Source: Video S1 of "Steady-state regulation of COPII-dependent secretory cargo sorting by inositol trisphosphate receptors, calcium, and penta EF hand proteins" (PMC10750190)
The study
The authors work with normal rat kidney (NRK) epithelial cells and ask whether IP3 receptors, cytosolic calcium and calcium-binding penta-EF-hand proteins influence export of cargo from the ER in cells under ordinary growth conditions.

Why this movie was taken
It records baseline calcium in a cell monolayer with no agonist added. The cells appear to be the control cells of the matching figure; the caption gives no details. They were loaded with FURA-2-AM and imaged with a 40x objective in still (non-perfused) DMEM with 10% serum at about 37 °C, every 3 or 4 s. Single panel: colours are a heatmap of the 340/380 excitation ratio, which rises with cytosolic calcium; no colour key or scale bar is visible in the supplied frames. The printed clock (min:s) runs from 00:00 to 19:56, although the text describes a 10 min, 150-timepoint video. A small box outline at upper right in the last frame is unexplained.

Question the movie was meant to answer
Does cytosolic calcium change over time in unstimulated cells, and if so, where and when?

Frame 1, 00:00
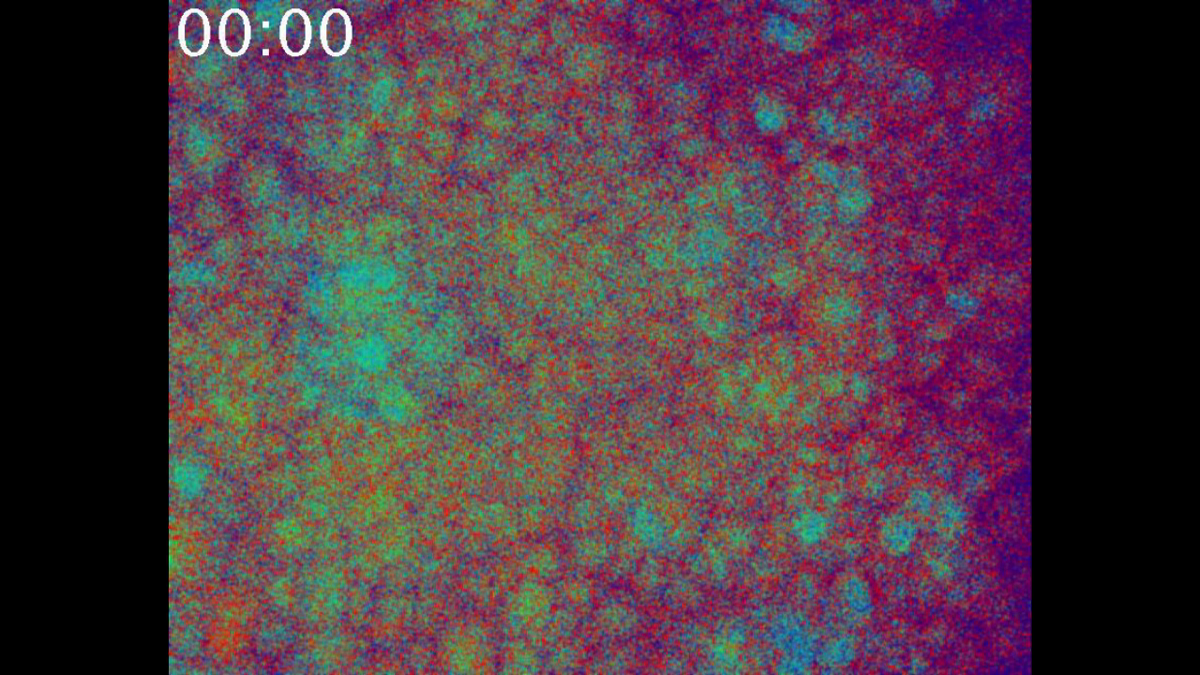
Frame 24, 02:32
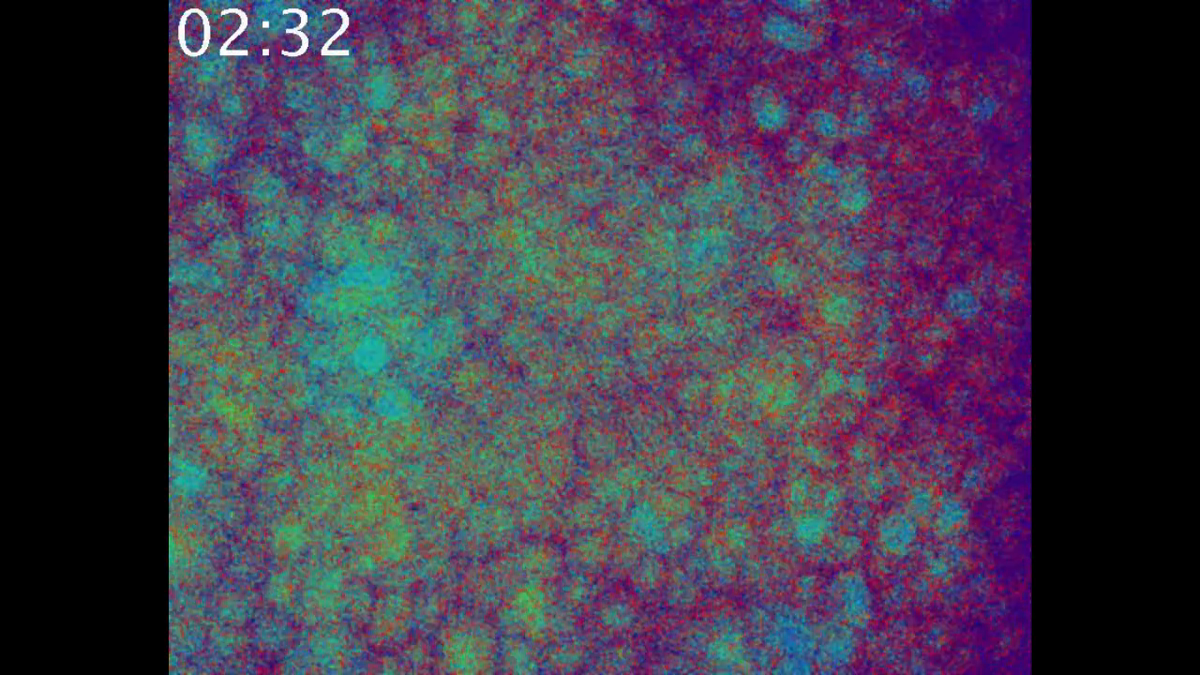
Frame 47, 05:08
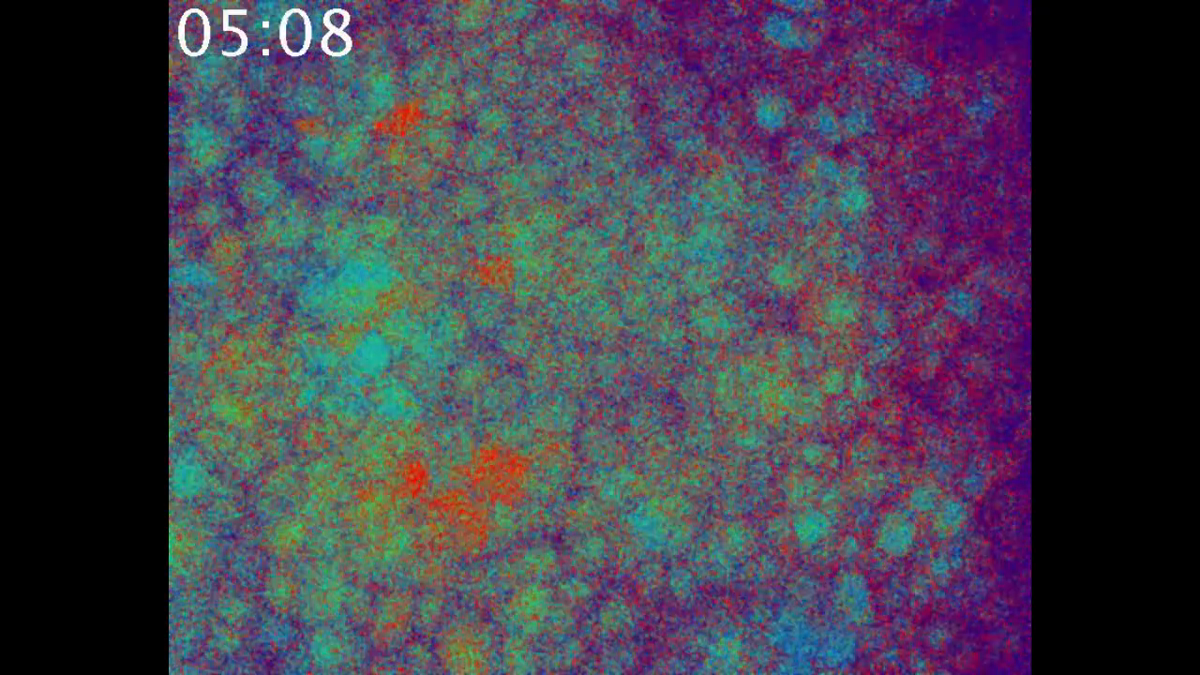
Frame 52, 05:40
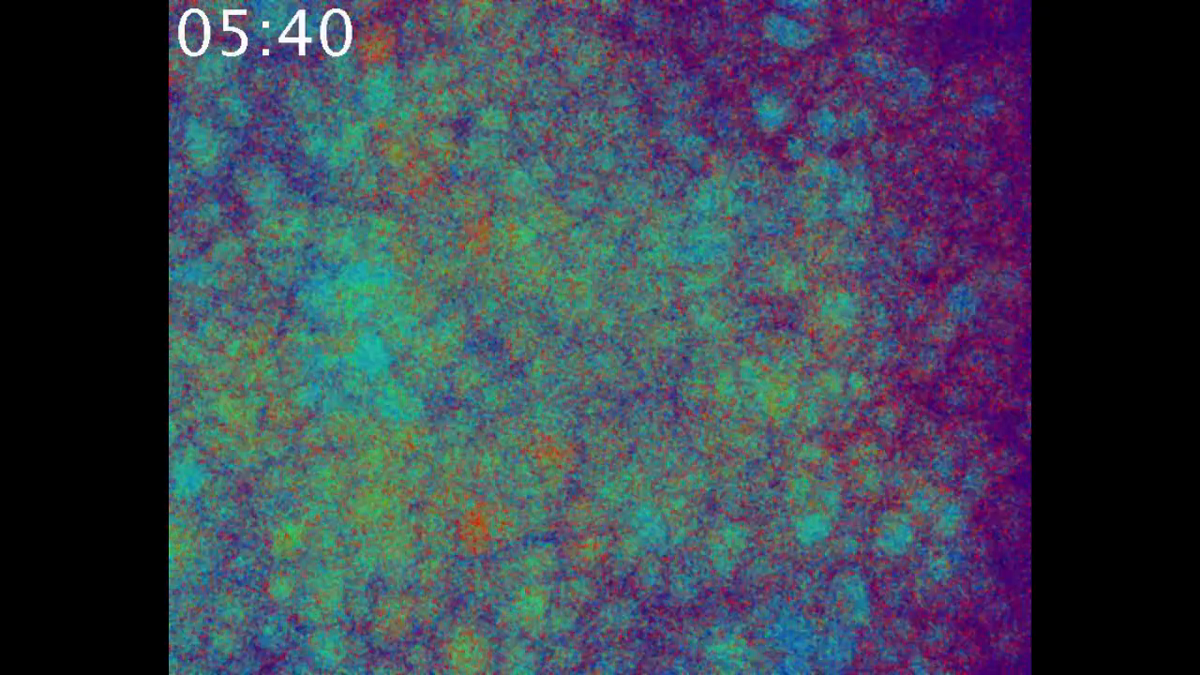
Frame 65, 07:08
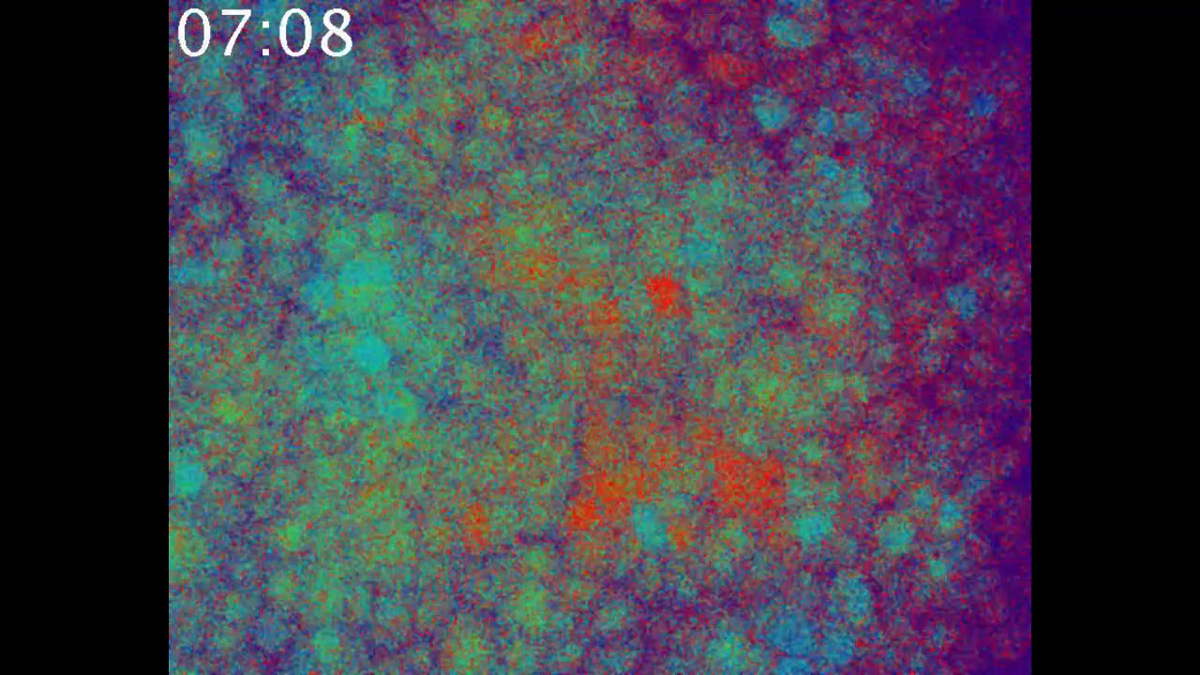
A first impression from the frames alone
The active territory moves rightward from bout to bout, across the quiet gaps between them. The notes describe left-to-right movement inside the largest episode, but the same direction links separate bouts. Activity is at the far left at 00:32, around and just right of the stable cluster by 05:08, in the middle at 06:12 to 06:48, in the right-hand group at 07:40, and near the right margin at 08:28. Left-hand cells do fire again (03:40, 04:40), so the boundary is loose, but each region seems to have a limited window of activity. A 45 s single-cell recovery time cannot explain memory over minutes. A ligand such as ATP drifting or diffusing through the unperfused medium, with receptor desensitization behind it, would fit. So would a slow tissue-level refractory state (both inference).

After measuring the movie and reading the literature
One slow calcium wave, not drifting separate bouts
Calcium activity does sweep left to right across this one resting kidney-cell sheet, but mostly as a single unbroken slow wave of about six minutes that the authors already describe, and a territory that moves on through silent gaps is not established.

The decisive tests, replicate dishes, rotation, known flow, apyrase and connexin block, cannot be run: the paper offers one movie. Everything below concerns one field.

The first reader saw activity move from the left edge to the right margin and proposed that this territory advances between separate bouts, across silence, so that the sheet remembers where it last fired.

The rightward order is real. Of 235 events in 176 of 432 cell-sized bins, 205 fall between 03:26 and 09:15, with rightward order in 15 of 15 image rows and a speed near 0.17 field widths per minute. Negative-going events are almost absent and the sheet is still.

The gaps are the weak part. No frame in that period is silent, 52 of 52, so the stages at 05:08, 06:12, 07:40 and 08:28 sample one wave. With no, one- or two-pixel linking the largest connected body holds 148, 164 or 203 of 205 events. It fragments at a high threshold (62 of 205), and its left-hand start joins only with linking, so 'one body' means continuous spread with patchy cells, not solid contact. Before it, an early burst of 18 events at the left edge is followed by silence, and the next 9 of 9 events are again at the left edge. The 12 late events show no rightward trend. Against this, the 30 events outside the wave still run left-early, right-late (rho 0.75); that is two groups, so a weak bias can be neither shown nor excluded.

Memory by complete desensitization fails where it can be tested: 7 of 18 early bins refired in the wave, and 5 of 10 late bins had fired in it. Most bins did not refire, which is uninformative because late events are rare. The front does not slow as passive diffusion would predict, though the right margin is dim and cut by the field edge. Advection and regenerative ligand release remain open, and several simultaneous patches are compatible with an extracellular component.

The source paper already describes this wave, from cell 26 at 04:44, upward and right, out of view after 07:44, with traces and heatmaps in Fig. 2A and 2C. It leaves mechanism open. The nearest independent case I opened is the cochlear slow wave, 1-3 um/s, apyrase-insensitive and connexin-dependent; fly discs show a slow IP3R wave too.

What is left is a speed and a hint that spikes inside the moving band do not themselves travel, which blur and slow sampling could produce. I score the finding low.

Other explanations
1. Ligand moving through still medium with desensitization behind it (first reader). The deciding tests (apyrase, flow, rotation) cannot be run. For: separate patches at top, middle and bottom at once (frame 47); the jump at 04:47. Against: 7 of 18 early bins refire about 3 min later and 5 of the 10 late bins had fired in the wave, so complete desensitization for minutes is excluded in those bins only; 11 of 18 early bins were not seen to refire. About 0.2 as a contributor; advection not excluded.
2. Purely passive diffusion from the left. It predicts a slowing front; the leading edge takes 364 s per field in the left half and 213 in the right, and dwell falls from about 80-120 to 55 s. Caution: the right margin is dimmer and cut by the field edge. Under 0.05.
3. Tissue-level refractory memory over minutes. Against: same refiring counts. For: 153 of 205 possible quiet bins cannot be used as evidence, and most wave bins (155 of 160) did not fire again late, which low event rate also explains. About 0.1.
4. Illumination, display or motion artefact. Flickers (frames 67, 120-121) were subtracted; 1 negative event of 236; the authors' traces show the same order. Under 0.02.
5. Weak real bias of activity to the left early and right late. For: rho 0.75 outside the wave. Against: late events trend leftward; N = 2 groups. About 0.1, cannot be tested here.

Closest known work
Nearest: PMC10750190 (source; opened): the same wave in the same recording, same direction and order. Left as new: only a speed in field widths/min and event counts.
Nearest independent: PMC6312409 (opened by keyword): slow periodic waves at 1-3 um/s in adult mouse cochlear supporting cells, about one per 10 min, apyrase-insensitive, blocked by connexin blockers. Same: slow, spontaneous, in an epithelium. Differs: tissue, and mechanism was tested.
- PMC4980486 (opened by keyword): slow IP3R- and Inx2-dependent waves in fly wing discs, 0.76 um/s in vivo; mechanically evoked or ex vivo.
- PMC5317010 (opened by keyword): fly-disc waves at 15-18 um/s in the pouch, gap-junction dependent, with a proposed refractory period; faster.
- PMC5640625 (opened by keyword): astrocyte waves, 22.6 um/s (gap junction) and 9.3 um/s (ATP diffusion); mechanically evoked, faster.
- PMC2857883 (abstract only): ATP-dependent stress waves in epithelial cancer monolayers.

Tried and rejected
- Cross-gap drift: 205 of 235 events are in the wave; restart is 9 of 9 at the left edge; late rho -0.56. Not rejected outright: rho is 0.75 for the 30 events outside the wave.
- 'One component at the strictest linking', as I first wrote: wrong. That run already used 1-pixel linking; with none, the largest body holds 148 of 205 events. Corrected.
- Passive diffusion: front does not slow.
- Refractory memory: 7 of 18 early bins and 5 of 10 late bins refire.
- Artefacts: flicker, drift, noise, negative events.
- Thresholds 20, 25, 35, 50 agree on rho, but not on connectivity.
- Eight searches; the NRK prostaglandin search gave nothing relevant. A check failed (missing module).
- Limits: colour is a clipped stand-in for the ratio; clock times are interpolated; absolute scale is uncertain.

